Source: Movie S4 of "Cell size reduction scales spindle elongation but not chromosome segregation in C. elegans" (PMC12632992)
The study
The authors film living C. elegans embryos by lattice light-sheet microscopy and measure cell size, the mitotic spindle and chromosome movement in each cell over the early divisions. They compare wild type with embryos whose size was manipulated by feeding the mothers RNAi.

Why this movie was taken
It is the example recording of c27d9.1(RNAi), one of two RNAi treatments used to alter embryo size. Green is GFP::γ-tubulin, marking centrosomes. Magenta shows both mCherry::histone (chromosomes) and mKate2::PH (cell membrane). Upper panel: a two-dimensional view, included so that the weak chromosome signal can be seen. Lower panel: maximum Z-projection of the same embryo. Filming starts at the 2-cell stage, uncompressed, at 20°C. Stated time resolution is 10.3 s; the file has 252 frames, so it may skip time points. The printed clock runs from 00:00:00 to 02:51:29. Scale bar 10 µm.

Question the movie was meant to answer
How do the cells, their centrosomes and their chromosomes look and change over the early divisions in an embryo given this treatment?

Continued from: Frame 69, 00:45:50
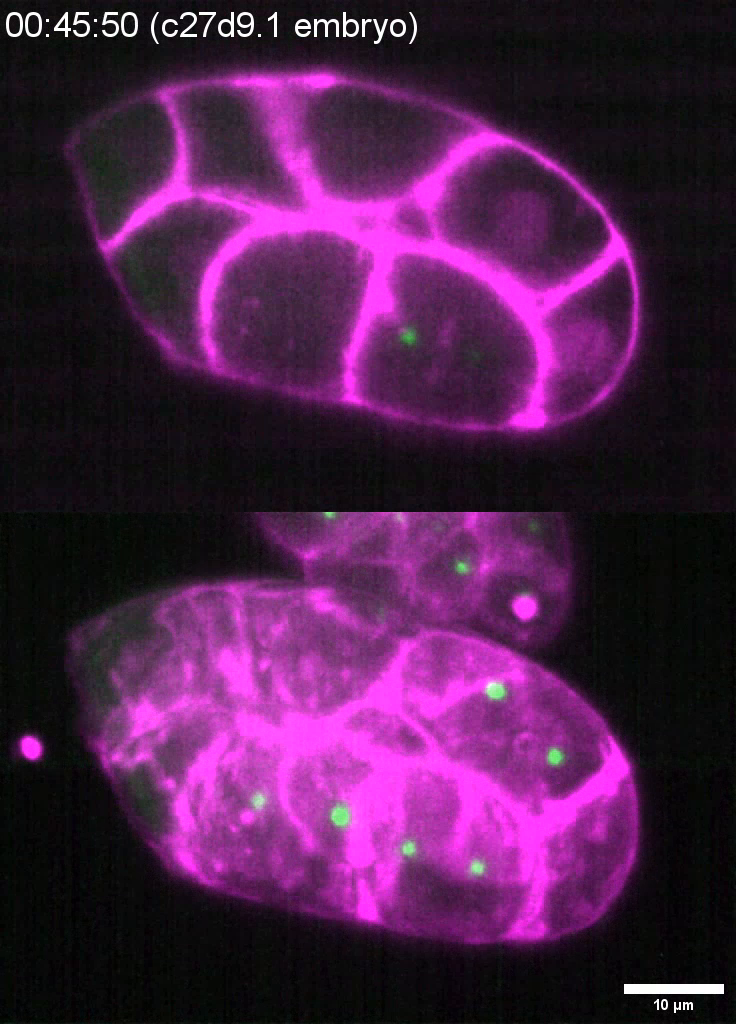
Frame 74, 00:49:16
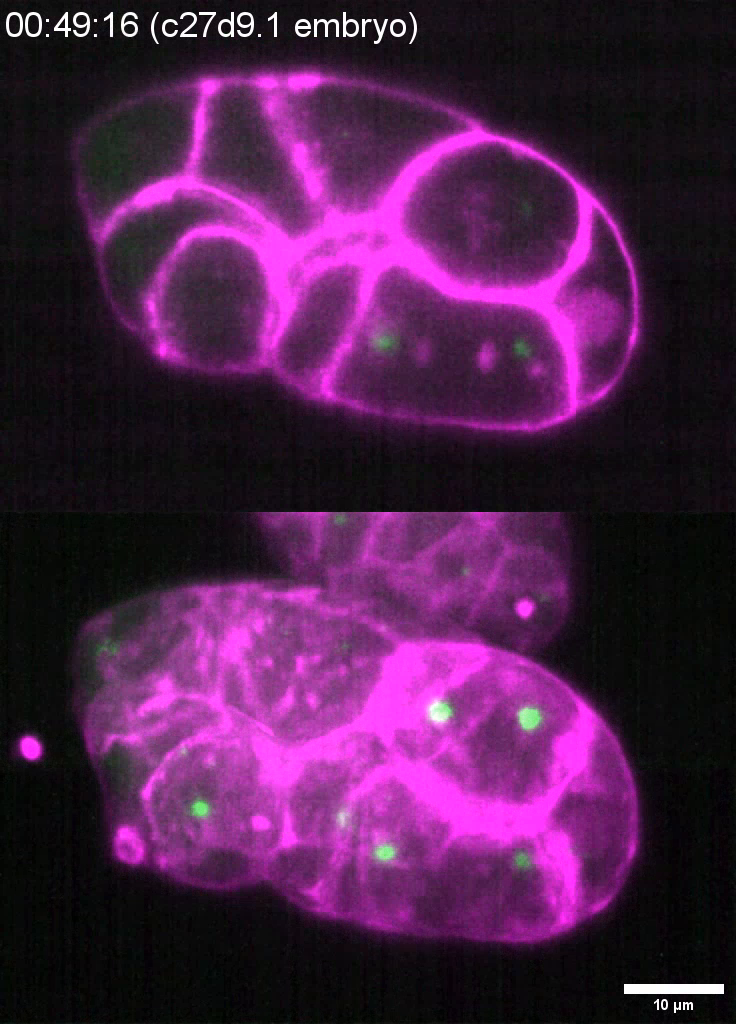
MS and E divide in succession along the embryo's length, and MS's suspected lead is confirmed at roughly 1 to 1.5 minutes. MS's poles, 8 µm apart in projection at 45:50, reach 11.5 µm by 46:31 and about 14 µm by 48:34. Its dorsal surface folds inward from 47:12, the ventral side follows, and membrane separates MSa from MSp in this plane by 49:16. Its γ-tubulin spreads and dims, fitting mitotic exit.

E forms a plate by 46:31. Its sister chromatids part by 47:53 and lie 5.5 µm apart at 48:34, then slow to about 6.5 µm. The poles spread from about 7 to 14 µm while each chromatin set stays roughly 3.5 µm from its pole, so spindle elongation accounts for nearly all segregation. In other work cortical pulling is the main driver of this elongation in C. elegans embryos (PMC8774166), which probably holds here. E has no clear furrow yet.

C rounds up, and its 9 µm centrosome axis turns from oblique to nearly lengthwise. Its diffuse histone becomes clumped at 49:16, suggesting late prophase or prometaphase. P3 remains in interphase.

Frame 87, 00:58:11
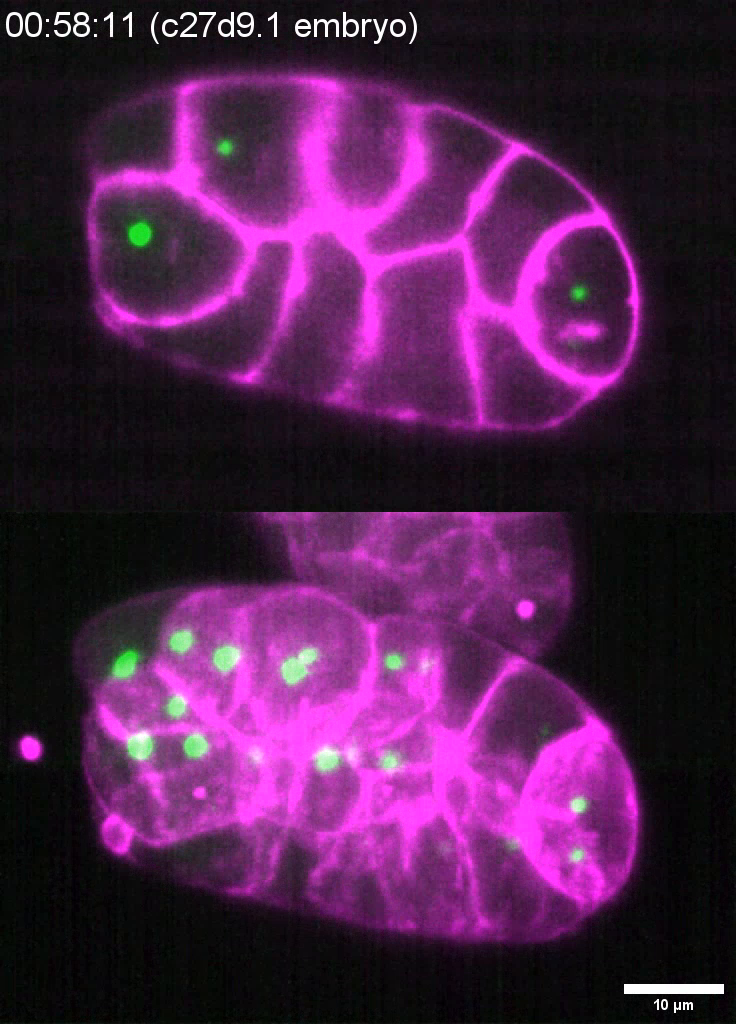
E and C complete their divisions, while P3 and the AB descendants prepare to divide, so the lineages stay staggered. E's ventral surface furrows by 49:57, and membrane separates Ea from Ep in this plane by 52:00. C follows about 3 minutes behind: its poles draw in from 9 to 7 µm in projection around a histone plate at 50:38, then spread to 11 µm by 52:00 and 14 µm by 54:04, fitting anaphase. C's furrow cuts in mainly from its free dorsal surface, probably because cell contacts restrain the inner side; it is a deep one-sided cleft at 54:45 and crosses this plane between about 55:26 and 56:49.

P3 builds centrosomes from 52:00. They reach about 9 µm apart around its nucleus, then close to 5 µm by 57:30-58:11 as histone condenses into a bar and the cell rounds, suggesting late prometaphase or metaphase. That spacing, below C's and E's 7 µm, fits spindle scaling in a smaller cell, although tilt could contribute.

AB centrosomes enlarge. The anterior-ventral pair closes from 8 to 5.5 µm as its cell rounds, probably marking prometaphase.

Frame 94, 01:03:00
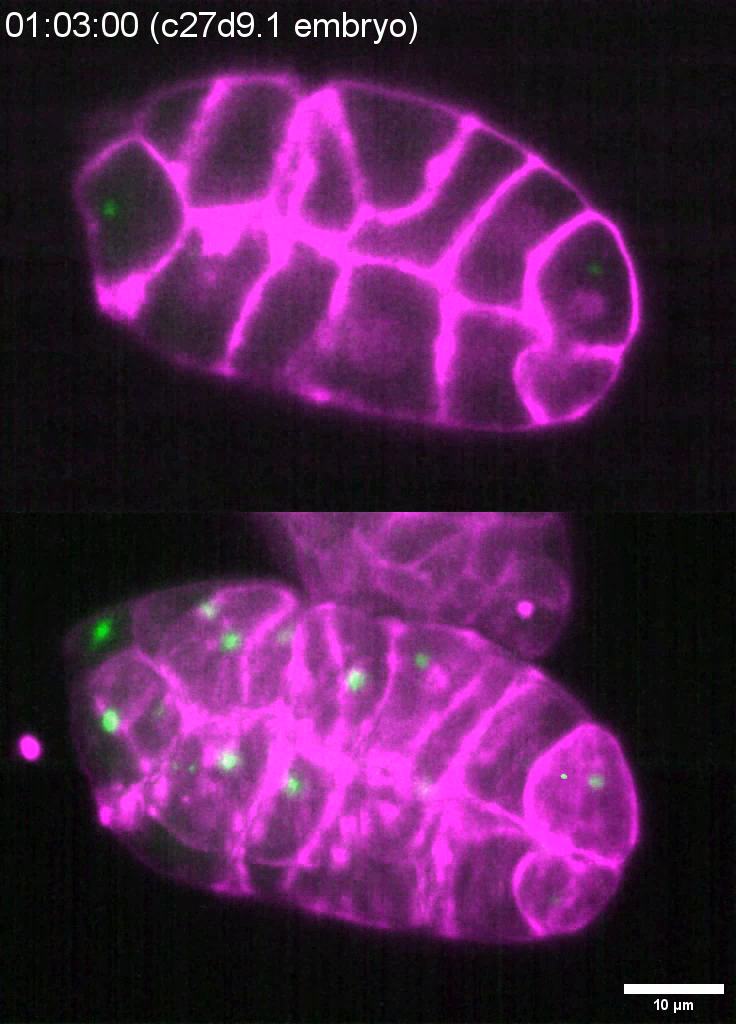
P3 and the AB descendants divide, completing the last asymmetric germline division and probably bringing the embryo to 24 cells. The anterior-ventral AB cell moves first: its poles spread in projection from 5.5 to 9 µm by 58:52 and 12 µm by 1:00:56, then stop, supporting the earlier prometaphase or metaphase reading. A mid-ventral pair follows within about 40 s and reaches 13 µm. Anaphase comes about 21 minutes after the previous AB anaphase, against roughly 18 before, so this cycle is longer. Furrows notch the dorsal surface by 1:00:56, and AB γ-tubulin then dims.

P3 holds its plate until 59:34 while its poles creep to 6.5 µm. By 1:00:56 they span 12 µm, with sister chromatids about 7 µm apart. Furrows cut in from both sides, and membrane crosses this plane by 1:02:18. The larger dorsal daughter is probably D, and the smaller ventral one P4, still beside the gut lineage. D's histone rounds and blurs by 1:03:00, suggesting nuclear reformation. Ea's hazy nucleus fits interphase.

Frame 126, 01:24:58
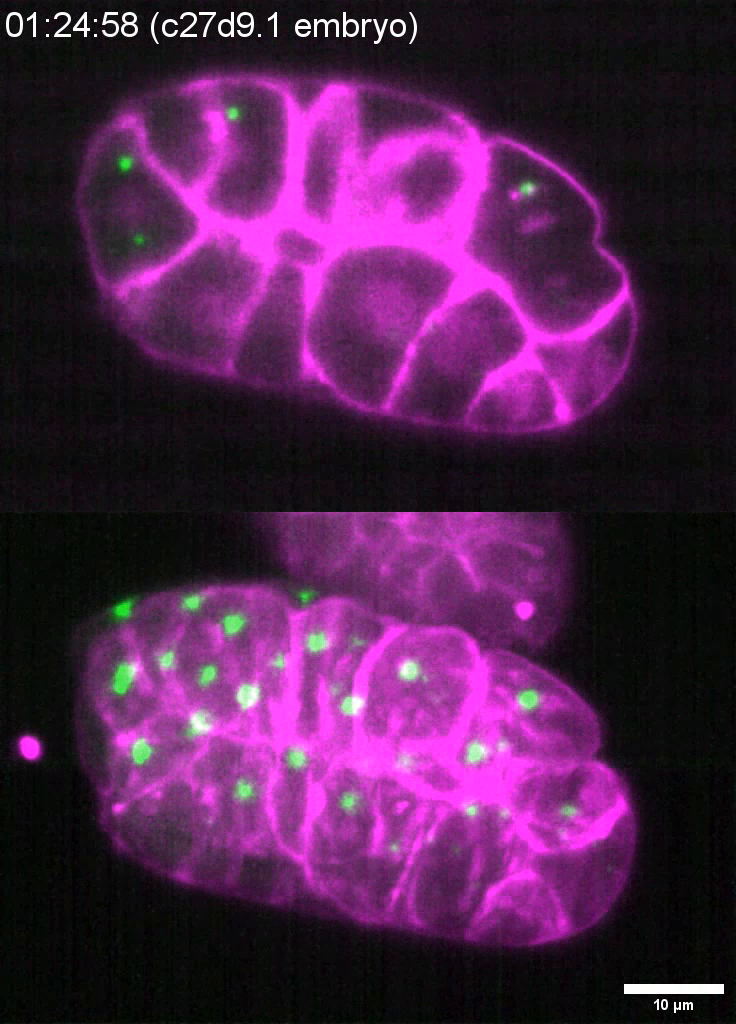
The embryo's cell cycles now stretch by different amounts: MSa and MSp divide first, Ca and Cp follow, and the AB descendants prepare their next round. In the presumed MS cells, γ-tubulin brightens by 1:10:33. Both pole pairs reach about 10-12 µm apart in projection by 1:13:59-1:14:40. A compact histone set then lies beside one pole of the anterior cell, and membrane parts its daughters in this plane by about 1:16:44. This fits anaphase at about 1:13-1:14, roughly 27 min after MS's; the foci then fade.

Ca and Cp build centrosomes about 7-7.5 µm apart by 1:17:25, then round up as the poles draw in to about 6 µm. Cp forms a plate by 1:21:32, and its sister sets part by 1:23:36. By 1:24:58 they lie about 6 µm apart, its poles 12 µm, and its free surface furrows. Ca's poles reach about 10.5 µm, so the sisters are nearly synchronous.

AB cells' centrosomes mature; the anteriormost pair flanks a hazy nucleus, fitting prophase. Ea and Ep keep diffuse nuclei about 37 min after E's anaphase, consistent with the gut lineage's known first G2 pause. They still reach the ventral surface here, so ingression is not complete. P4 and D also remain in interphase.

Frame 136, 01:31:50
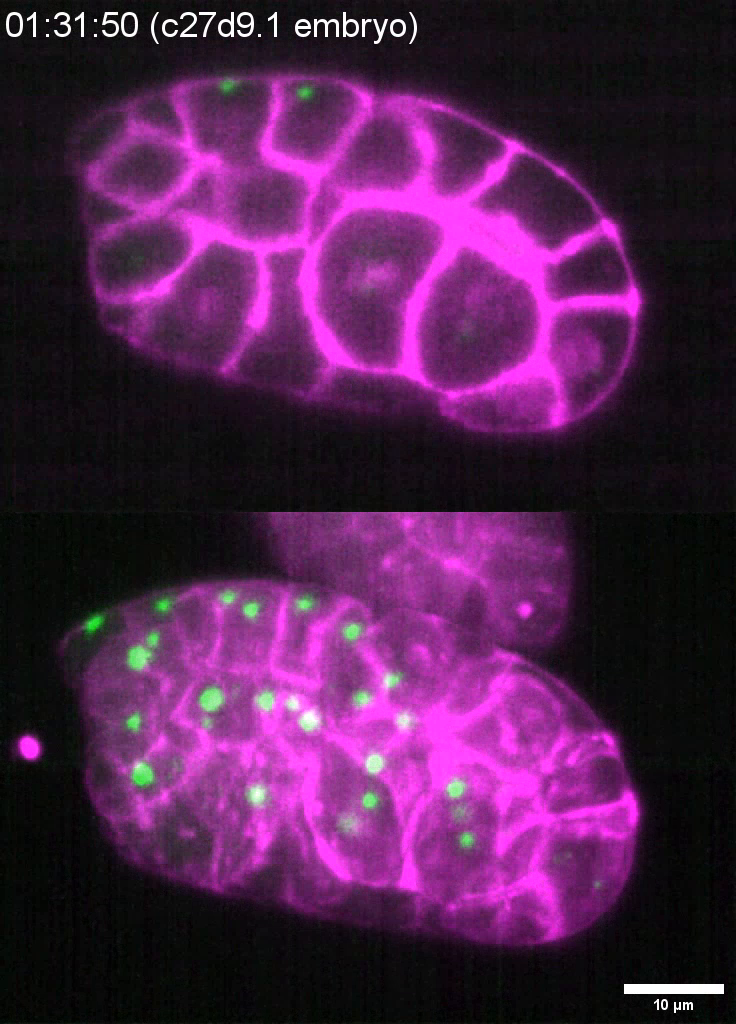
Ea and Ep sink inside the embryo and start leaving their long interphase, so gut ingression and cell-cycle re-entry meet here. Both cells still reach the ventral surface at 1:28:24, then round up. By 1:31:50 a thin neighbouring profile lies beneath Ea in this plane, and the presumed P4 extends beneath most of Ep. In normal embryos apical actomyosin contraction in Ea and Ep combines with extensions from surrounding cells, and P4 blebs toward the closing cleft (PMC3583717). Ea's histone clumps, while Ep's stays diffuse with centrosomes about 5 µm apart in projection, so Ea probably leads. Mitotic entry comes roughly 44 minutes after E's anaphase, ending the gut lineage's pause.

The AB descendants divide roughly 30 minutes after their last anaphase, against 21 before. The anteriormost cell's poles close from 8 to 5.5 µm around a histone plate at 1:28:24; the cell lengthens by 1:29:46, then membrane partitions that region.

Cp's sister histone rounds up and its γ-tubulin fades by 1:27:02, but its one-sided furrow still leaves an inner gap at 1:28:24 and crosses this plane only by about 1:29-1:30, so nuclear reformation precedes full closure.

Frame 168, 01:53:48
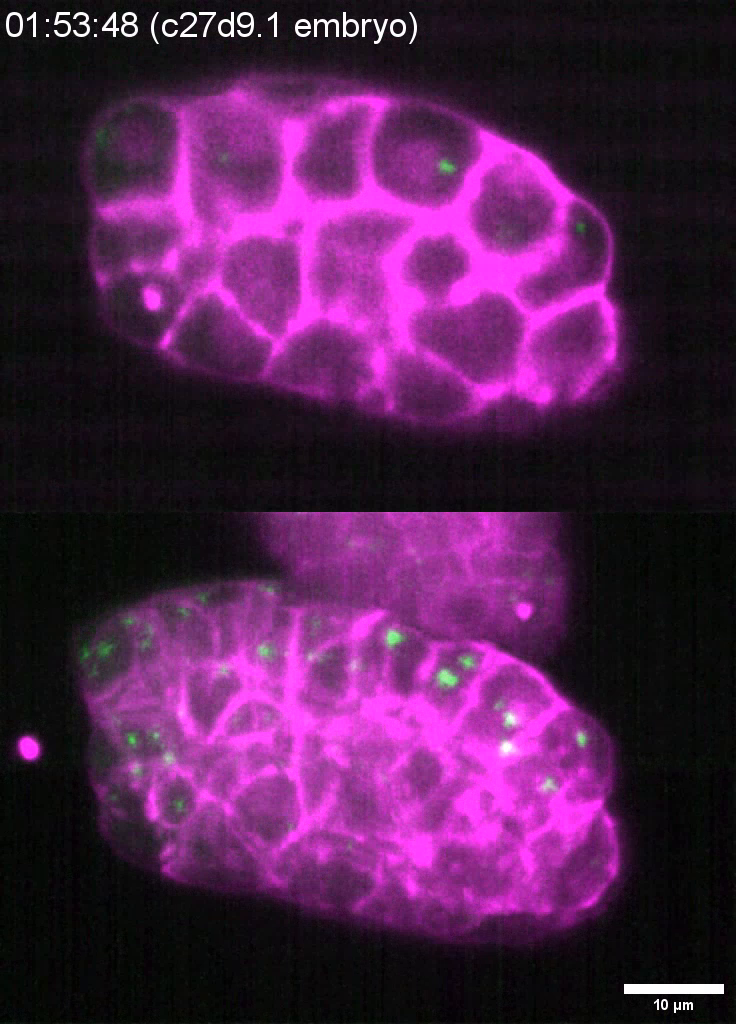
The gut precursors finish sinking and probably divide across the depth, while the MS, D and C lineages divide or prepare to divide in turn. Ea's profile shrinks by 1:35:16, when Ep is round, with compact central histone and poles only about 4 µm apart in projection. Ep's poles then widen to about 6.5 µm by 1:36:38, its histone leaves this plane, and its profile falls from about 95 to 45 µm² by 1:39:23 without being cut by membrane here. That fits division through the depth, as E daughters normally do left-right, with Ea leading as suspected.

A profile follows on in Ep's place without a break; it may be an Ep daughter or P4, because the flat presumed P4 profile beneath Ep has left this plane by about 1:38. This cell tapers toward the ventral surface and is covered by neighbours by 1:50:22, so something posterior still sinks after Ep, but P4's own entry cannot be followed.

AB γ-tubulin fades by 1:39:23. A presumed MS descendant holds histone between poles 5.5 µm apart at 1:42:49; smaller ventral profiles by 1:50:22 suggest completed divisions. D's poles spread from about 4 to 7 µm by 1:46:15, suggesting anaphase. At 1:53:48 posterior-dorsal, presumably C-derived cells round up with bright centrosomes and a still-hazy nucleus, fitting prophase, while small AB foci return.

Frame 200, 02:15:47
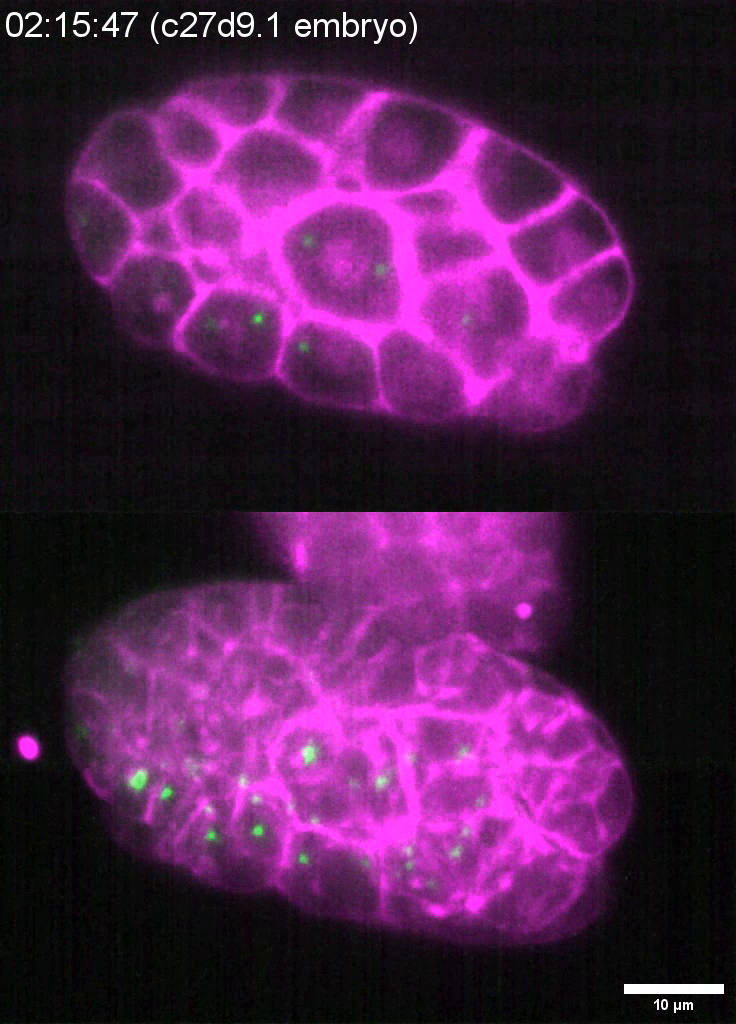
The AB and posterior-dorsal, presumably C-derived cells finish a staggered wave of divisions, then mitosis passes to ventral and internal lineages. AB γ-tubulin peaks at 1:57-2:01. The anteriormost cell holds a histone bar at 2:01:22 and smaller profiles replace it by 2:04:48, about 33 minutes after the plate of the previous round, so this cycle is only slightly longer than the last. A C-lineage cell shows a histone bar beside one pole at 1:57:14. By 2:08 γ-tubulin has faded there, and a row of smaller cells lines that surface, with hazy interphase nuclei by 2:15.

Anterior-ventral cells, probably MS descendants, build centrosomes from 2:12. One now holds clumped histone between poles 5 µm apart in projection, fitting prometaphase. Ventral neighbours continuously cover a large internal cell, probably an Ea daughter. Its centrosomes, 8 µm apart around a hazy nucleus, suggest prophase nearly 40 minutes after the E daughters divided.

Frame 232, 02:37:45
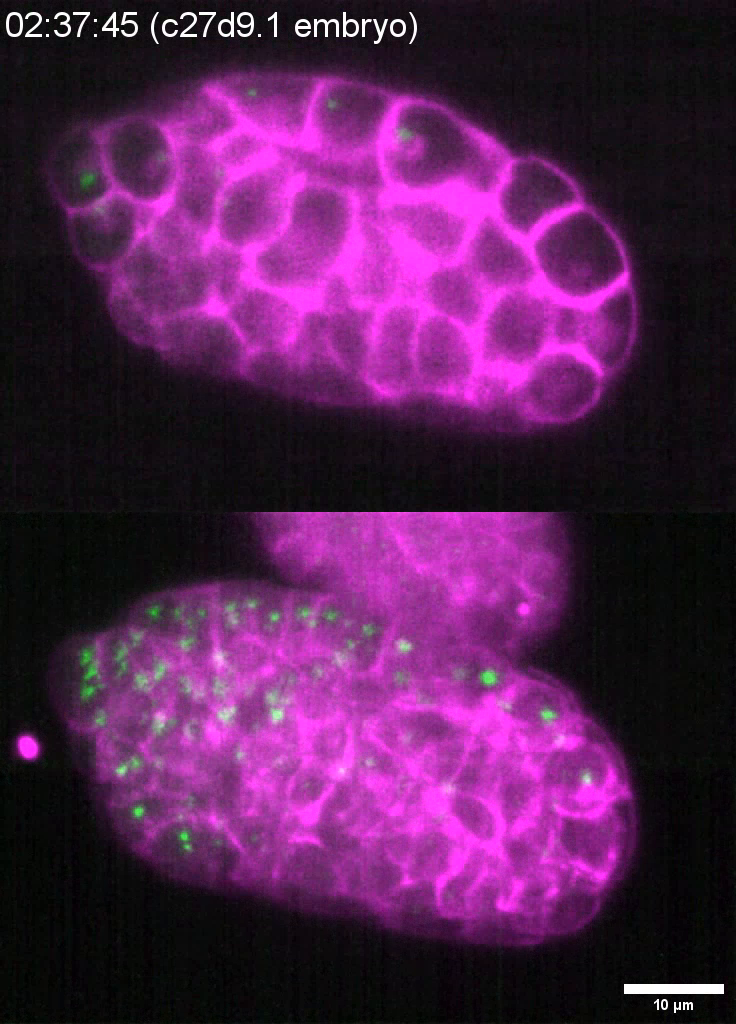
A presumed gut precursor divides inside the embryo, ventral cells divide alongside it, and mitosis then passes to the posterior cells and back to the AB lineage, so division timing still follows lineage. The probable Ea daughter's poles close from about 8 to 5 µm in projection, and a histone plate stands between them by 2:17:50, confirming the prophase reading. Its sister sets part by 2:19:54, lie about 5 µm apart at 2:20:35 and 7 µm at 2:21:16. The poles reach 9 µm, and a furrow pinches the cell down to a thin neck by 2:22:39. A more posterior internal cell, an Ep daughter or P4, shows a compact histone disc at 2:22:39 that becomes a hazy nucleus by 2:24:42, which fits division through the depth 2-3 minutes behind. Ventral cells, probably MS-derived, hold histone bars between about 2:16:28 and 2:21:16, and narrow cells then line that surface, keeping the gut lineage covered.

A posterior-ventral cell, perhaps of D or C origin, holds compact histone at 2:30:12, and a posterior-dorsal one at 2:34:19, which appears as a face-on disc by 2:35:42 and a smaller set at 2:37:04.

Dense AB γ-tubulin foci return across the anterior half by 2:34-2:38, roughly 36 minutes after their last peak. A large dorsal cell forms a plate between poles about 5 µm apart at 2:35:42-2:36:23. By 2:37:04 one histone set lies against a pole, and the cell's far end has narrowed by 2:37:45, fitting anaphase.

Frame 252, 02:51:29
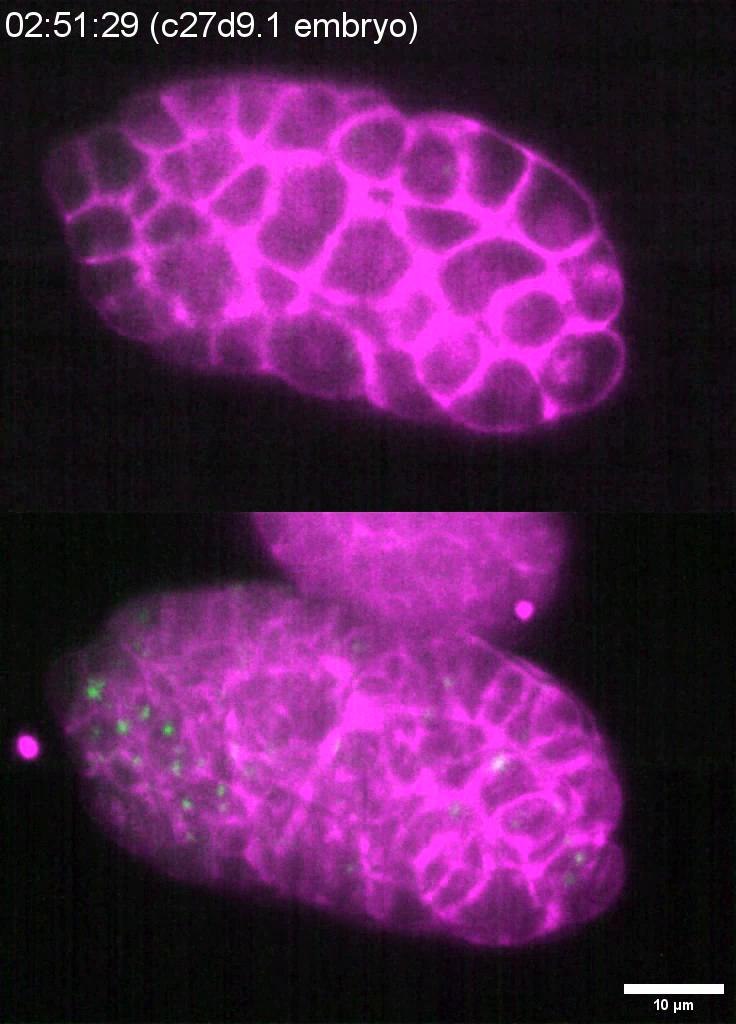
The AB lineage completes another mitotic wave and the embryo ends as many small, asynchronous cells. The large dorsal cell finishes its division: it shortens by 2:38:26, and membrane separates a narrower neighbour from it in this plane by 2:39:49 as its histone blurs. AB γ-tubulin foci stay dense until about 2:39-2:40, then thin out by 2:44-2:46, fitting pericentriolar material disassembly at mitotic exit. The foci still bright near the anterior end at 2:51:29 may belong to MS descendants, last seen building centrosomes about 36-39 minutes earlier, or to late AB cells.

Another dorsal cell rounds up by 2:46:00 and lengthens at 2:46:41 with a small histone mass toward one end. It is constricted into two lobes by 2:48:03, and the two smaller round profiles persist to the end, so it divides within about two minutes. At the posterior end, a rounded cell, perhaps of C or D origin, gathers compact histone at 2:51:29, so it is probably entering mitosis.

Large internal cells, probably gut precursors, keep diffuse histone without clear foci, consistent with interphase. Lineage-specific timing therefore persists under this RNAi, as in normal embryos, while cell size falls.

